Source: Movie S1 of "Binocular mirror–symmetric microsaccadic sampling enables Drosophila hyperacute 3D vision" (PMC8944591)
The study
The authors combine synchrotron X-ray imaging, electrophysiology, high-speed light microscopy, modelling and behaviour to study how photoreceptors in the two compound eyes sample light.

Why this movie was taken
It presents the in vivo X-ray imaging at the ESRF synchrotron (beamline ID16b, 100 nm resolution). Intact living adult Drosophila, probably wild type (not stated for this file), were imaged with brief X-ray flashes of 200 to 300 ms at different intensities. The file is an edited presentation: it opens with an aerial photograph and the ESRF logo, and later shows a computer-drawn set-up with overlaid panels. The right panel, labelled "Camera + speed heatmap", is for greyscale X-ray images with movement speed in colour. The left panel, "Displacement", plots movement as coloured lines; the colours probably stand for X-ray intensities, but no key is visible in the frames checked. Some printed text gives the authors' own conclusions. No clock or scale bar is visible in those frames, and many frames are repeats.

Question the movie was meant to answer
What, if anything, moves inside the left and right eyes during X-ray exposure, where and in which direction, and does it depend on X-ray intensity?

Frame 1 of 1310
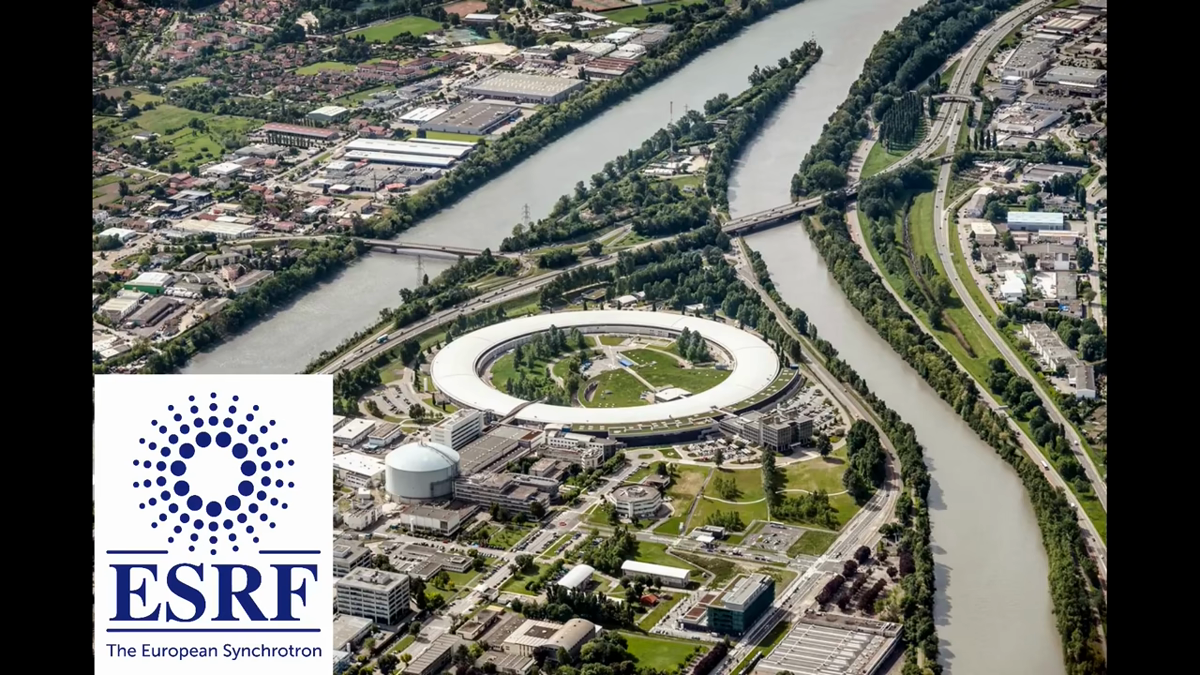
The system is the pair of compound eyes of a living adult Drosophila, each built from roughly 750 ommatidia. Under each lens, eight photoreceptors (R1-R8) hold their rhodopsin in rhabdomeres, rods of tightly packed microvilli that act as light guides. In earlier work, light-activated rhodopsin was shown to drive a Gq protein and phospholipase C, which cleaves PIP2 in the microvillar membrane; TRP and TRPL channels then open and the cell depolarises. The same work linked PIP2 loss to a fast contraction of the photoreceptors, probably because the membrane shrinks and tightens. Such a contraction could shift the rhabdomeres beneath their lenses and so move the patch of world each cell samples.

X-rays pass through the opaque cuticle, so they can show structures deep in both eyes at once. The experiment asks whether tissue moves during a 200 to 300 ms flash, in which direction in each eye, and whether the movement scales with intensity. The X-rays might themselves excite the photoreceptors, but eye muscles, whole-head movement, heating or radiation damage could also displace tissue and must be separated from that.

No fly is in view yet: this frame shows only the synchrotron that supplies the beam, so it says nothing about the resting state of the eyes.

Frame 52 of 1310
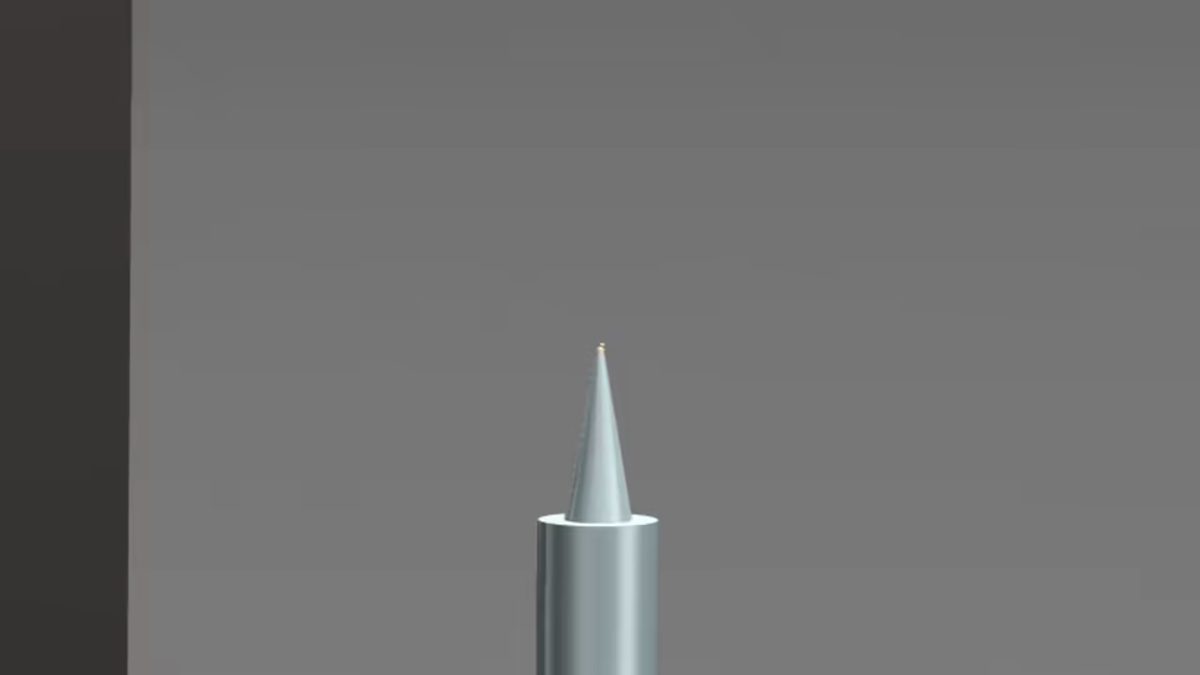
The fly has probably now entered the scene, but only as a drawing: the tiny object at the tip of the conical holder is likely its head, too small here to show eyes or ommatidia. No living tissue has been imaged yet, so photoreceptor state and movement are still unknown.

If the holder grips the fly as drawn, it should limit whole-head and body movement, one of the alternative sources of displacement. It would not stop movement inside the head capsule. In flies, small muscles attached near the retina can shift the whole retina beneath the fixed lenses, while photoreceptors can contract on their own when phototransduction starts. Both could therefore still act in a restrained, intact animal, and telling them apart will depend on the timing, direction and location of any tissue movement in each eye.

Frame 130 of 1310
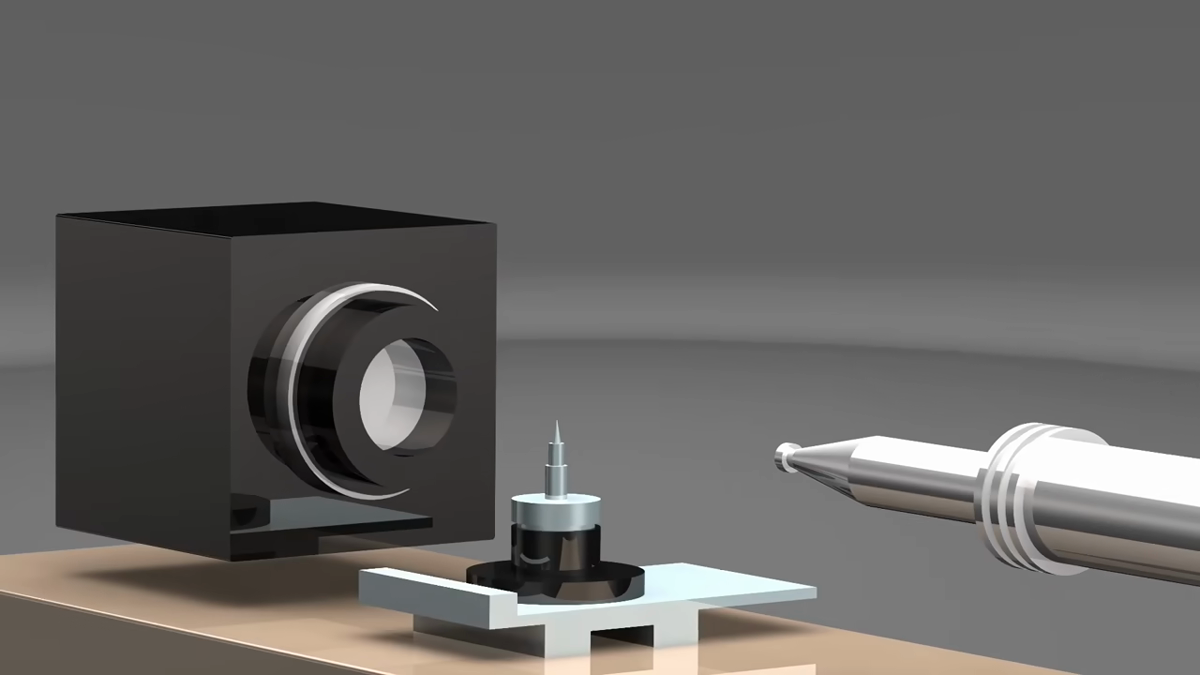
The fly's eyes still show nothing of their physiology: the drawing has only pulled back, leaving the animal too small to make out at the holder tip, between what is probably the X-ray outlet and the camera.

This layout matters for reading the tissue later. If the beam crosses the head to reach the camera, each image is a shadow of overlapping lenses, photoreceptors and other head tissues, formed by their differences in density. Retinal shifts across the beam would show, while shifts along it would be largely hidden.

The beam that makes the image may also be the stimulus, so photoreceptors cannot be imaged in a truly unexposed state. The start of each flash is the nearest thing to rest. In other work, fly phototransduction begins within milliseconds of bright light, so a photoreceptor-driven movement should start early in a 200 to 300 ms flash, whereas heating would probably build up more gradually.

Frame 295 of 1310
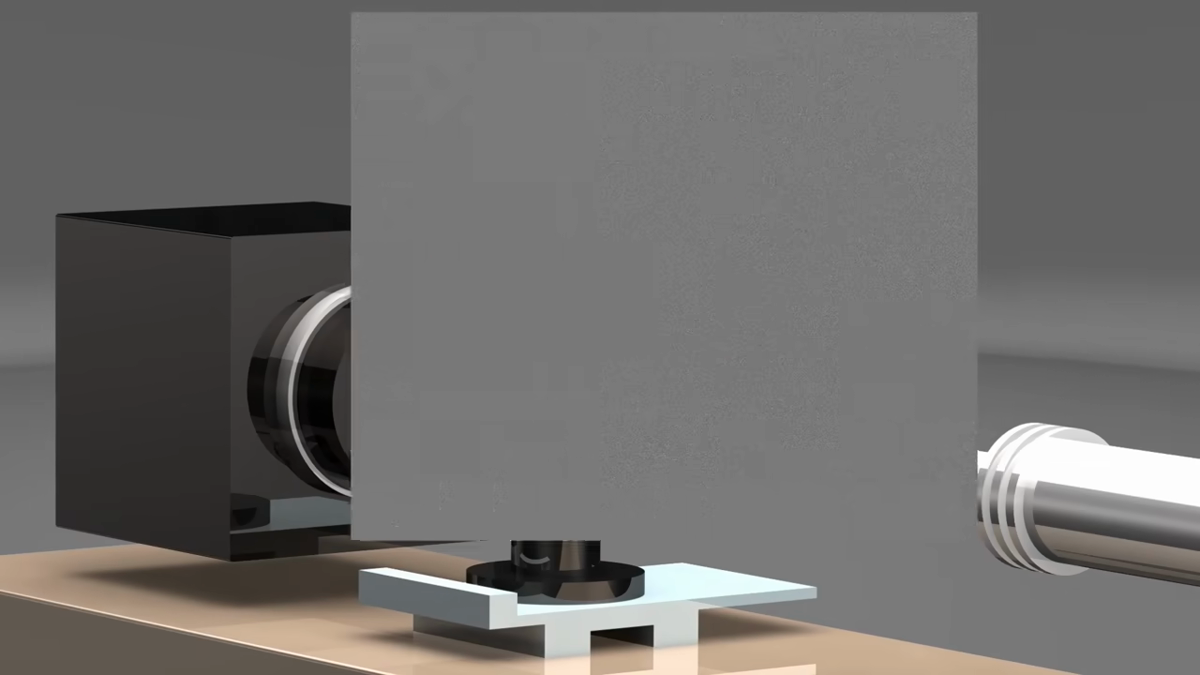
The living fly's head now comes into view for the first time, and only while the beam crosses it to the camera; before and after, the camera records just featureless noise. This supports the earlier point that the eyes cannot be imaged unexposed.

Both compound eyes bulge from the sides of the head, their fine repeating texture probably produced by overlapping rows of ommatidia. Two rounded, bristle-bearing lobes at the front are probably the antennae. Inside, curved outlines probably mark air sacs, brain borders and cuticle, because density edges, especially air against tissue, bend X-rays strongly. Individual rhabdomeres cannot be picked out.

The front and rear cuticle stay still during the exposure, so the whole head does not jerk, but tissue inside both eyes moves slightly. It shifts forward, toward the antennae, by roughly 0.1% of the head's width, about a micrometre if the head is 0.8 mm wide. Most of the shift comes early in the exposure and is then held, while the brain between the eyes moves backward. Motion inside a still head fits photoreceptor contraction or a retinal muscle pull, not a shared head shift.

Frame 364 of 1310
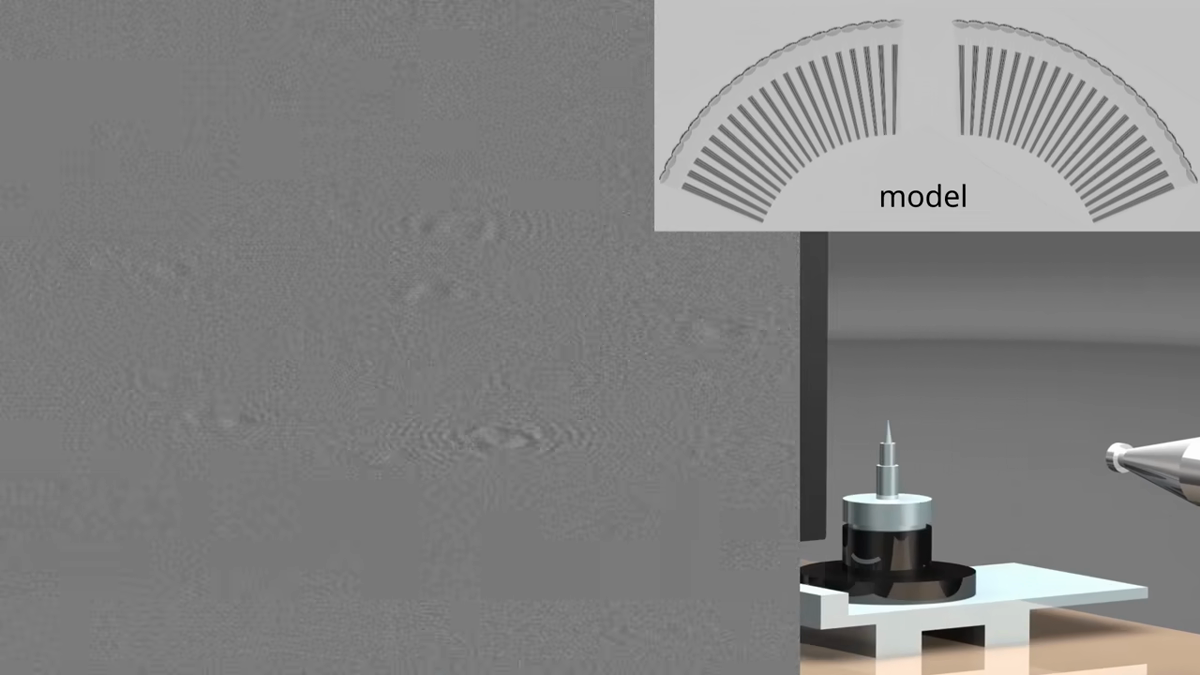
The fly's eyes are not being imaged in this interval: the camera holds only noise with faint ripples and no recognisable head or eye outline, so there is still no evidence that tissue moves or stays still.

A drawing labelled "model" now sets out the anatomy to look for. In each eye, the scalloped outer arc probably stands for the corneal lenses, and the radiating dark rods for the photoreceptor columns, one bundle per ommatidium. The gap between them fits the cone that passes light from lens to rhabdomere tips. The curved eye fans the columns out, so each ommatidium faces a different part of the world, and the two eyes mirror each other across the head.

The rods hold still here. The layout does suggest a test: photoreceptor contraction or retinal muscle pull should move the rods while the lenses stay put, whereas head movement should carry both together.

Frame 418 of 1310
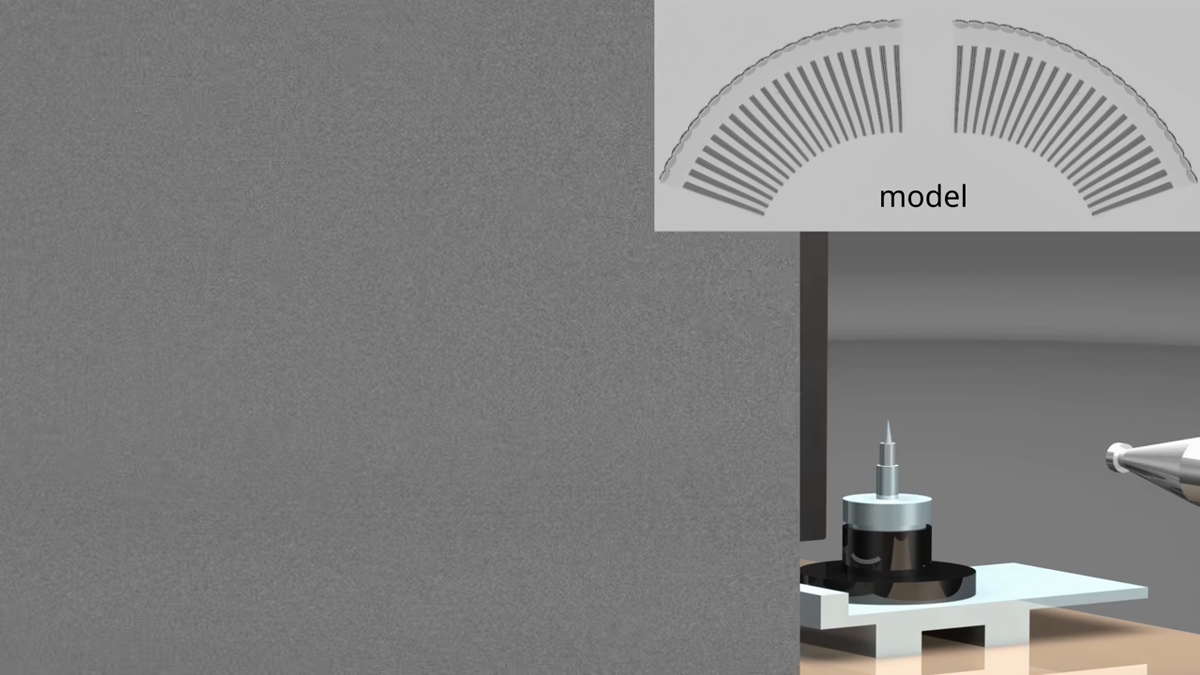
The fly's eyes are exposed again, and their tissue moves in step with the drawing. In the drawing, when the beam comes on, the photoreceptor columns swing toward the midline in mirror image while the lenses stay fixed; they move early in the flash, hold their new position, and have only just begun to return once the beam goes off.

The living tissue follows the same early rise and hold, but by only about 0.1 to 0.3% of the head's width, roughly 1 to 2 micrometres in a head 0.8 mm wide. Along the inner edge of each eye it shifts outward and forward; farther forward it turns toward the midline. The brain between the eyes moves backward, while the outer eye rim, antennae and rear cuticle stay still. Each retina therefore seems to sweep from back to front, in mirror image, although rhabdomeres are not resolved.

If the photoreceptors share this shift, each cell's sampled patch would move the opposite way, because the lens inverts the image. An early rise and hold suits photoreceptor contraction better than gradual heating. Retinal muscle remains possible: its pull has been proposed to swing the retina's rear outward as its front moves inward (PMC10103069).

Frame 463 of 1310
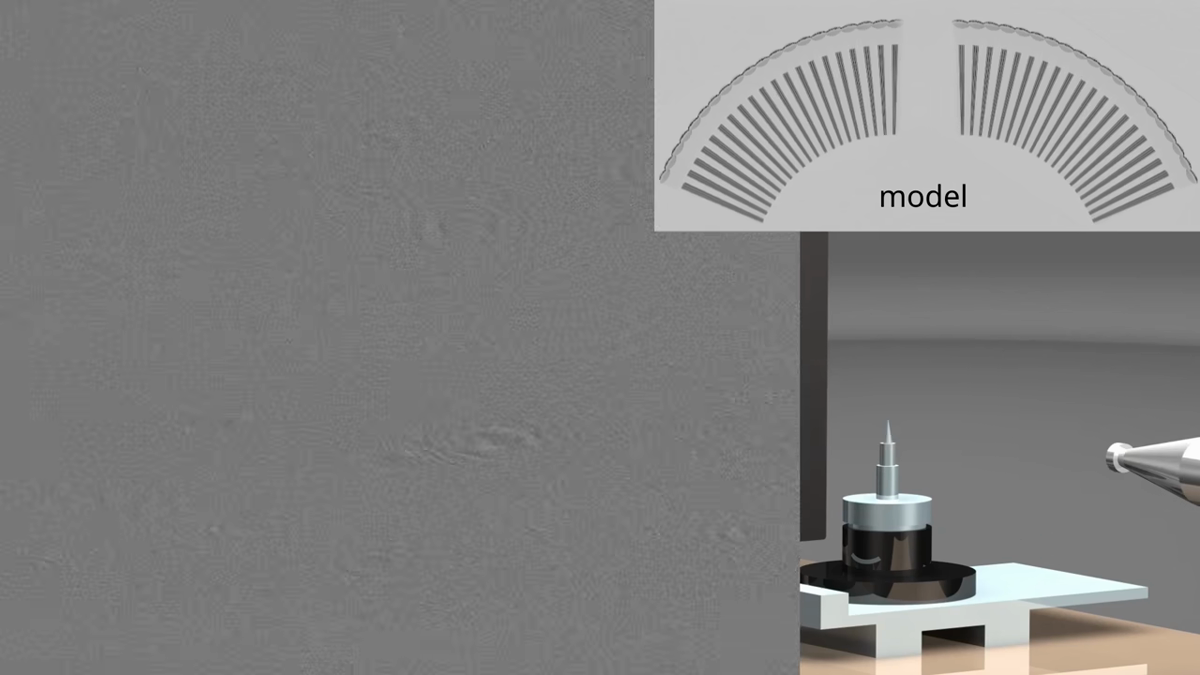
The drawn photoreceptor columns now relax in the dark, sliding away from the midline in both eyes to near their pre-flash positions while the lenses stay fixed. Their return is gradual and slower than the swing at flash onset, although the drawing may not run in real time. The drawing thus proposes a reversible movement rather than lasting damage.

In other work, when light ends, arrestin switches rhodopsin off, phospholipase C activity falls and PIP2 is resynthesised. If contraction drives the shift, membrane recovery and elastic recoil would probably restore the columns, and recovery slower than activation fits that chemistry. Relaxing retinal muscle could do the same.

The living eyes give no evidence either way: with the beam off, the camera shows only noise and faint patches that match no anatomy. Because exposure is needed for imaging, dark recovery must be inferred from where the tissue sits when the next flash begins.

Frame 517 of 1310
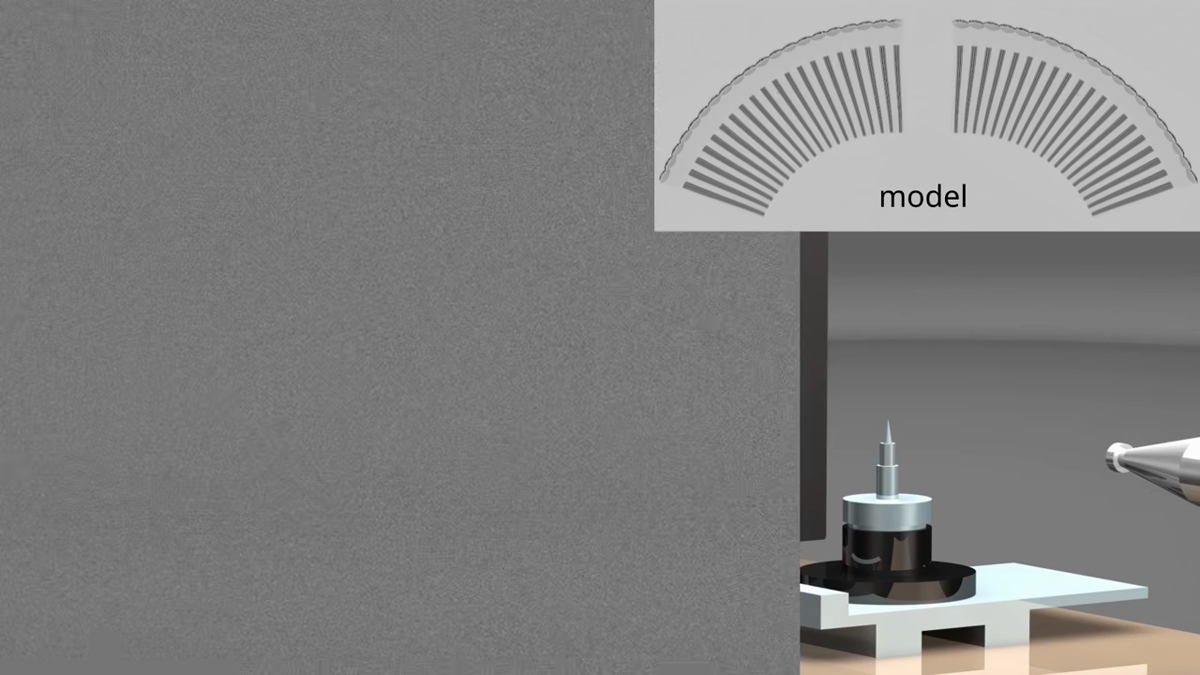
The drawn photoreceptors go through a second cycle: when the beam returns, the columns in both eyes swing toward the midline again under fixed lenses. Most of the swing comes early in the flash, then the columns hold until the beam ends, and they are still close to the shifted position now. At the outer edges of the eyes, the deep ends travel further than the tips, so these columns tilt as well as slide. The tips matter most for vision, because they sit near the lens focus and set where each cell looks.

The living eyes move as before, forward within a still head, but this is the first exposure shown again: every X-ray image matches its counterpart, and the shift follows the same course. A true second response would have meant that enough rhodopsin signalling and PIP2 had recovered in the dark. A replay says nothing about recovery or repeatability.

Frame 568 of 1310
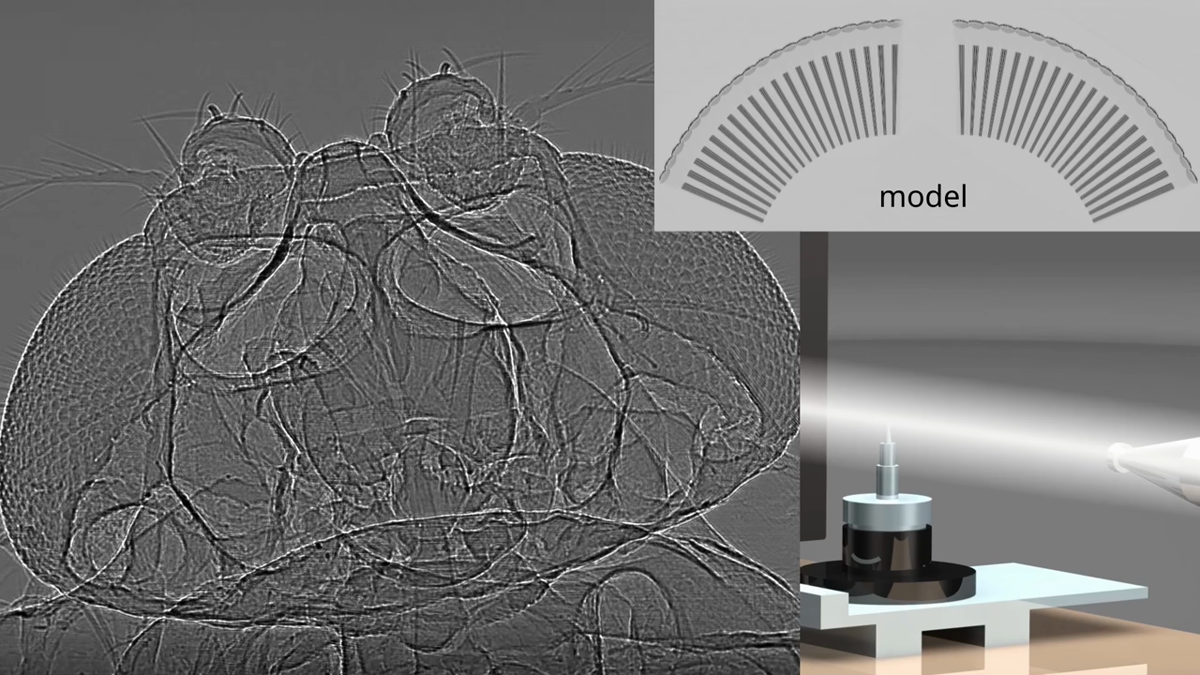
The drawn photoreceptor columns finish relaxing in the dark, moving away from the midline to near their starting position in both eyes under fixed lenses. A third showing of the same flash has just begun, with the columns still near rest, so the swing is not yet visible. Because it is a replay, the starting position of the living tissue does not show that it recovered in the dark.

The living head reappears with the beam. The long, branched aristae support the earlier identification of the antennae, and a lattice of facets covers both eyes.

If X-rays do move the photoreceptors, something must first trigger phototransduction: probably rhodopsin is excited directly or by faint light generated in irradiated tissue. Mutants could test this: without phospholipase C (norpA), contraction should fail, whereas flies lacking the photoreceptor transmitter histamine (hdc) should still contract but lose any muscle reflex that depends on that signal.

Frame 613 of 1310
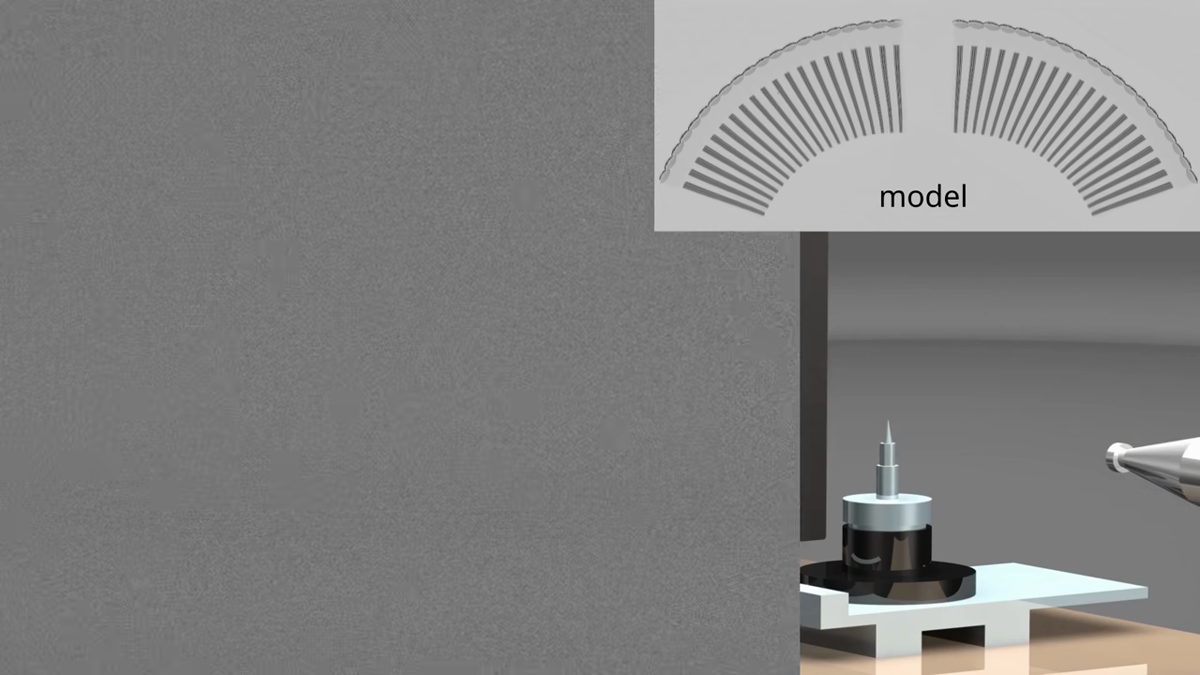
The drawn photoreceptors complete a third swing toward the midline: the columns in both eyes shift early in the flash, hold until the beam ends, and are still displaced in the first dark moment, with lenses fixed and deep ends again moving furthest at the outer edges. A hold would mean, if contraction drives it, that PIP2 breakdown and resynthesis reach a balance in the microvilli, keeping the membrane tight while stimulation lasts. The undiminished size is no evidence against adaptation or damage, because the same flash is being shown a third time.

Because each lens inverts the image, this swing would sweep both eyes' views outward, away from the midline. If the drawing shows the head from above, that matches the front-to-back image flow of forward flight.

In the living fly, the head, antennae and eye borders stay put throughout exposure, while tissue inside both eyes repeats its small forward sweep, and the image is lost when the beam stops. The sweep places the motion inside the eyes, but whether photoreceptors or retinal muscles drive it remains open.

